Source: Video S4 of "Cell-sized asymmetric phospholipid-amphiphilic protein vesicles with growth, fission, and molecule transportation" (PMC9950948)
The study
The authors build cell-sized artificial vesicles with phospholipid in the outer leaflet and oleosin, an amphiphilic plant protein, in the inner leaflet. They test the vesicles' membrane properties and their response to lysophosphatidylcholine (lyso-PC) micelles supplied from outside. No living cells are filmed.

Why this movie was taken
It is the comparison without oleosin. A vesicle made of lipid only (liposome) is filmed by time-lapse confocal microscopy after 16:0 lyso-PC micelles are added to the outer solution (final concentration 250 µM). The micelles contain a small fraction (0.14 mol %) of TopFluor lyso-PC, shown in green, which reports where the labelled lyso-PC is. Red is resorufin, a small soluble dye loaded in the vesicle's inner solution. Single panel, two colours overlaid. Scale bar 5 µm. No clock is printed; the frame interval and total duration are not stated. How this lipid vesicle was prepared is not stated explicitly for this experiment.

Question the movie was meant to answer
After lyso-PC micelles are added, what happens, if anything, to the green and red signals and to the size and shape of a vesicle lacking oleosin?

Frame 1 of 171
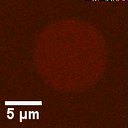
The system is a lipid-only vesicle: a phospholipid bilayer, presumably a single one, enclosing water and the small soluble dye resorufin. The membrane should hold resorufin in only as long as it stays sealed, so loss of dye from the lumen would report leakage or rupture, although resorufin can probably also cross intact bilayers slowly and can bleach. The challenge is 16:0 lyso-PC, a single-chained, cone-shaped lipid supplied as micelles. Monomers leaving the micelles, or micelles meeting the membrane, can add lyso-PC to the outer leaflet. In other work palmitoyl lyso-PC did not flip to the inner leaflet over many hours (PMC10598287), so uptake could crowd the outer leaflet and favour outward curvature, pores or solubilisation. With no oleosin inner leaflet, this vesicle shows what a plain bilayer does under that load.

At this point the vesicle is intact and round, about 9.9 µm across, as expected for a closed membrane without visible deformation. Resorufin fills the lumen evenly but exceeds the signal outside by only about a third, which could mean some external dye or detector background. TopFluor lyso-PC forms no visible rim, so little labelled lipid has accumulated in the membrane; at 0.14 mol % label, low uptake could go unseen. The frame does not show whether micelles have already reached it.

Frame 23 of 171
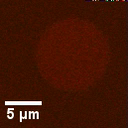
The bilayer is still sealed and has not visibly responded. The vesicle stays round and about 9.9 µm across, with no bud, tube or shrinkage, so any lyso-PC that has entered the outer leaflet has not yet changed area or curvature enough to resolve. Its small sideways wander is what a free vesicle does by Brownian motion or slow flow.

Resorufin still fills the lumen evenly above the outside level. The lumen has dimmed by about 4% and the outside by slightly less, gradually and together, so bleaching or a drift in illumination is a more likely cause than leakage; a large, lasting pore would probably have let so small a dye equilibrate quickly in a vesicle this size.

TopFluor lyso-PC still marks no rim and does not visibly rise in the surrounding solution. Either micelles have not arrived in quantity, or uptake is below what the sparse label can show, so this stability cannot yet be read as resistance to lyso-PC.

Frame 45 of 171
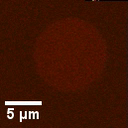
The vesicle still shows no resolvable response to lyso-PC: its bilayer stays closed and round, with an unchanged diameter of about 9.9 µm. No bud or tube forms, and the small back-and-forth drift of the whole vesicle needs no membrane change to explain it.

Resorufin remains evenly spread in the lumen and above the outside level throughout. Lumen and outside both dim by a further 4%, smoothly and side by side, which points to bleaching or changing illumination more than to dye leaving the vesicle. The persisting difference across the membrane argues against rupture or a large, lasting pore, though not against brief or very small defects.

TopFluor lyso-PC still gives no visible rim and no clear rise inside or outside. Lyso-PC may be entering the outer leaflet too sparsely labelled to see, with the added area too small to resolve, or little may be entering at all; the frames cannot separate these.

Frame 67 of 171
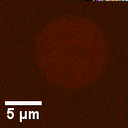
The lipid bilayer still holds with no visible response: the vesicle stays round and about 9.9 µm across, and no bud large enough to resolve leaves it as it drifts slightly. Budded daughters only 20–30 nm wide, which lyso-PC produces from liposomes in other work (PMC10598287), would be invisible here.

Resorufin remains evenly spread and above the outside level. Lumen and outside have each dimmed by another 4%, gradually and in step. That is unlike the abrupt loss expected from rupture, and a loss shared with the solution is better explained by bleaching or illumination than by dye crossing this membrane.

TopFluor lyso-PC still marks no visible rim and does not clearly rise on either side. The unchanged outline suggests that net lyso-PC insertion is small so far. A few percent of added outer-leaflet area could still be hidden, taken up as membrane tension, fluctuations too fine to resolve or such tiny buds.

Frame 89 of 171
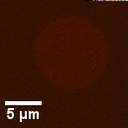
The lipid vesicle passes through this interval without a visible response: it stays closed, round and about 9.9 µm across, and no resolvable bud, tube or internal vesicle forms. The constant size and roundness suggest that neither membrane area nor enclosed volume has shifted much. Solubilisation that stripped lipid from the bilayer would be expected to shrink or burst the vesicle, and nothing of that kind shows.

Resorufin still fills the lumen evenly above the outside level. Both sides dim a further 4–5%, with no sudden step, so bleaching or illumination remains sufficient to explain the fading, and lyso-PC-induced leakage is not needed.

TopFluor lyso-PC marks no rim visible by eye and does not build up in the lumen. Averaged around the whole circumference, the membrane is perhaps very slightly brighter than at the start, a hint too weak to call uptake.

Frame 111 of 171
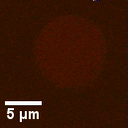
The membrane is probably beginning to collect a trace of labelled lyso-PC. By eye TopFluor gives only faint flecks that come and go at the edge, but averaged around the circumference the rim's small excess over the lumen is about twice that of the first frames. The solution shows no clear rise, so the lyso-PC may be arriving at very low concentration and concentrating in the bilayer.

The lipid vesicle remains closed and round, with only slight drift and no bud or tube, but its outline narrows from about 9.9 to 9.8 µm. Inserted lyso-PC should add area, so this is not the growth expected from uptake. The edge also blurs slightly, so the imaged section is probably sliding off the vesicle's equator, although a small loss of membrane and volume cannot be excluded.

Resorufin still fills the lumen evenly above the outside level. Both sides dim by another 5–6% without a step, which again favours bleaching or illumination over leakage, and the remaining contrast shows that the bilayer has not opened widely.

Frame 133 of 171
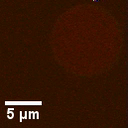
The bilayer goes on gathering a little labelled lyso-PC: TopFluor now gives a very faint, broken edge that persists from frame to frame, and its average excess over the lumen more than doubles in this interval. Early uptake into the outer leaflet is likely, far too little to reshape the vesicle; the lumen gains no TopFluor.

The vesicle is carried about 2.5 µm sideways, almost all in two or three frames early in the interval, then nearly stops. Because it moves as a whole, with no bud, tail or lasting distortion, a brief flow or a stage shift is more likely than a membrane response. The bilayer remains closed and round. Its outline narrows a little further, from about 9.8 to 9.7 µm, with no jump expected of a tear; a slowly drifting focal section remains the simplest explanation.

Resorufin crosses this displacement with no sudden loss, still evenly spread and above the outside level, so the move did not tear the membrane. Lumen and outside dim together by another 5%.

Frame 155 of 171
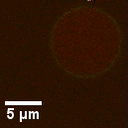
The lipid bilayer is now clearly taking up labelled lyso-PC: TopFluor rises from a faint, broken edge to a thin, nearly continuous rim, mostly over the second half of the interval, confirming the faint edge of the last note as early uptake. Signal around the whole circumference fits insertion from all sides, with fluid lipids spreading it laterally. The solution outside is still no brighter, so the membrane is probably concentrating lyso-PC from a dilute supply. Micelles merely stuck to the surface could also give a rim, but no lasting bright spots mark docking. Sharper focus is an unlikely cause, since the edge does not sharpen and the outline narrows rather than widens.

The vesicle stays round, about 9.6 µm across, with no resolvable bud or tube. That is slightly less than in the last note, so lyso-PC insertion has not enlarged it; any area gained is too small to resolve, hidden by the shifting section or offset by lipid loss.

Resorufin stays above the outside level, so the membrane has not opened widely. It now dims about twice as fast as before, by about 11% in the lumen and outside alike, which favours bleaching, illumination or detection over leakage. TopFluor does not rise in the lumen.

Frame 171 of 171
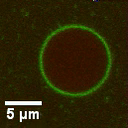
The lipid bilayer now takes up lyso-PC strongly. TopFluor in the membrane roughly doubles every five frames and ends as a bright, continuous rim. The outside solution brightens only in about the last ten frames, after the rim was already climbing, and specks then drift in, so the micelle front has probably just arrived, perhaps on the flow that carries the vesicle about 3 µm. The specks are too large for single micelles and may be lipid aggregates. The rise of the solution itself rules out a focus shift as the whole explanation, and suggests the long quiet period mostly reflected scarce lyso-PC rather than a resistant membrane.

The nearly even rim fits insertion and lateral mixing, though some surface-bound micelles could contribute. The lumen stays dark at its centre apart from a slight glow spreading from the rim, so micelles do not enter in bulk over these frames.

The vesicle remains round, without resolvable buds or rupture, and the bright membrane circle stays close to 9.5 µm across, so uptake brings no measurable growth. Added area is therefore small, hidden or balanced by lipid loss. Resorufin dims quickly inside and outside until about five frames before the end, then appears to level off, partly because the bright TopFluor signal spills into the resorufin signal. No sudden loss marks a breach. The movie ends while uptake is still rising, so later shape changes are untested.

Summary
A closed lipid membrane keeps resorufin in its lumen, while lyso-PC arriving from outside can insert into the outer leaflet, where it should add area and favour outward curvature. The frame interval is unknown, so times are frame numbers. From frame 1 to about 88 the vesicle stayed round and 9.9 µm across, with no TopFluor rim visible by eye. Labelled lyso-PC had probably not yet arrived in quantity. A trace at the membrane, measurable only when averaged around the circumference, emerged at about frames 90–110, before the whole vesicle was displaced at frames 117–119. It was a faint edge by 133 and a thin, nearly continuous rim by 155, then roughly doubled every five frames to the end. The outside solution brightened only from about frame 162, with drifting specks. The membrane thus accumulated labelled lyso-PC around its whole circumference, probably by insertion and lateral mixing, while the lumen gained almost none. Resorufin dimmed throughout, inside and outside nearly in proportion, without a sudden loss. The vesicle did not visibly bud, form tubes, grow or burst; its outline narrowed by 3–4% from about frame 89, probably because the imaged section slid off the equator.

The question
The movie answers this partly. TopFluor lyso-PC accumulates at the membrane of a vesicle lacking oleosin: not visible by eye early, a trace at 90–110, faint at 133, clear by 155 and strong at 171. Resorufin falls by about 39% in the lumen and 37% outside, faster at frames 150–165. This shared loss is mostly bleaching, illumination or detection, and the membrane did not open widely; permeation or small leaks cannot be excluded, especially as the lumen begins only a third brighter than the outside. The shape stays round. The apparent diameter goes from 9.9 µm to about 9.5–9.6 µm, a decline that starts before strong uptake, so it is not evidence of a lyso-PC effect. In the companion movie of an oleosin vesicle given the same lyso-PC (Video S1), the vesicle deforms and divides while its rim, as displayed, is dimmer than this one's at the end. That suggests the lipid bilayer is harder to reshape, but display settings and exposure times may differ. Strong uptake here begins near the end and is still rising, so later deformation is untested.

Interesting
1. The membrane becomes a bright rim without growth. Other work puts the onset of lyso-PC-driven budding near 2 mol % in the outer leaflet, gives daughter vesicles of 20–30 nm, and finds that budding is limited by excess membrane area (PMC10598287). A round, taut vesicle may have little area to spare, and such small buds would be invisible here. Uptake is likely, the fate of the added area uncertain. Label the phospholipid separately, calibrate rim intensity, deflate the vesicle osmotically before adding lyso-PC, and take z-stacks to separate shrinkage from focus drift.

2. The membrane signal appears well before the outside brightens. The bilayer probably concentrates lyso-PC from a dilute leading edge of monomers or micelles. Fairly sure of the order, less of the cause. Dequenching is unlikely, because at 0.14 mol % most micelles should carry no more than one label. Test with controlled flow and concentrations below and above the critical micelle concentration.

3. Resorufin fades before TopFluor lyso-PC is detectable, and on both sides of the membrane, so most of the loss is probably independent of leakage. In Video S1 the lumen dims and then brightens again at nearly constant size, which also shows that brightness is not a simple count of dye. The faster fading as lyso-PC arrives is unexplained. Film without lyso-PC, vary illumination, and load a larger, impermeant dye.

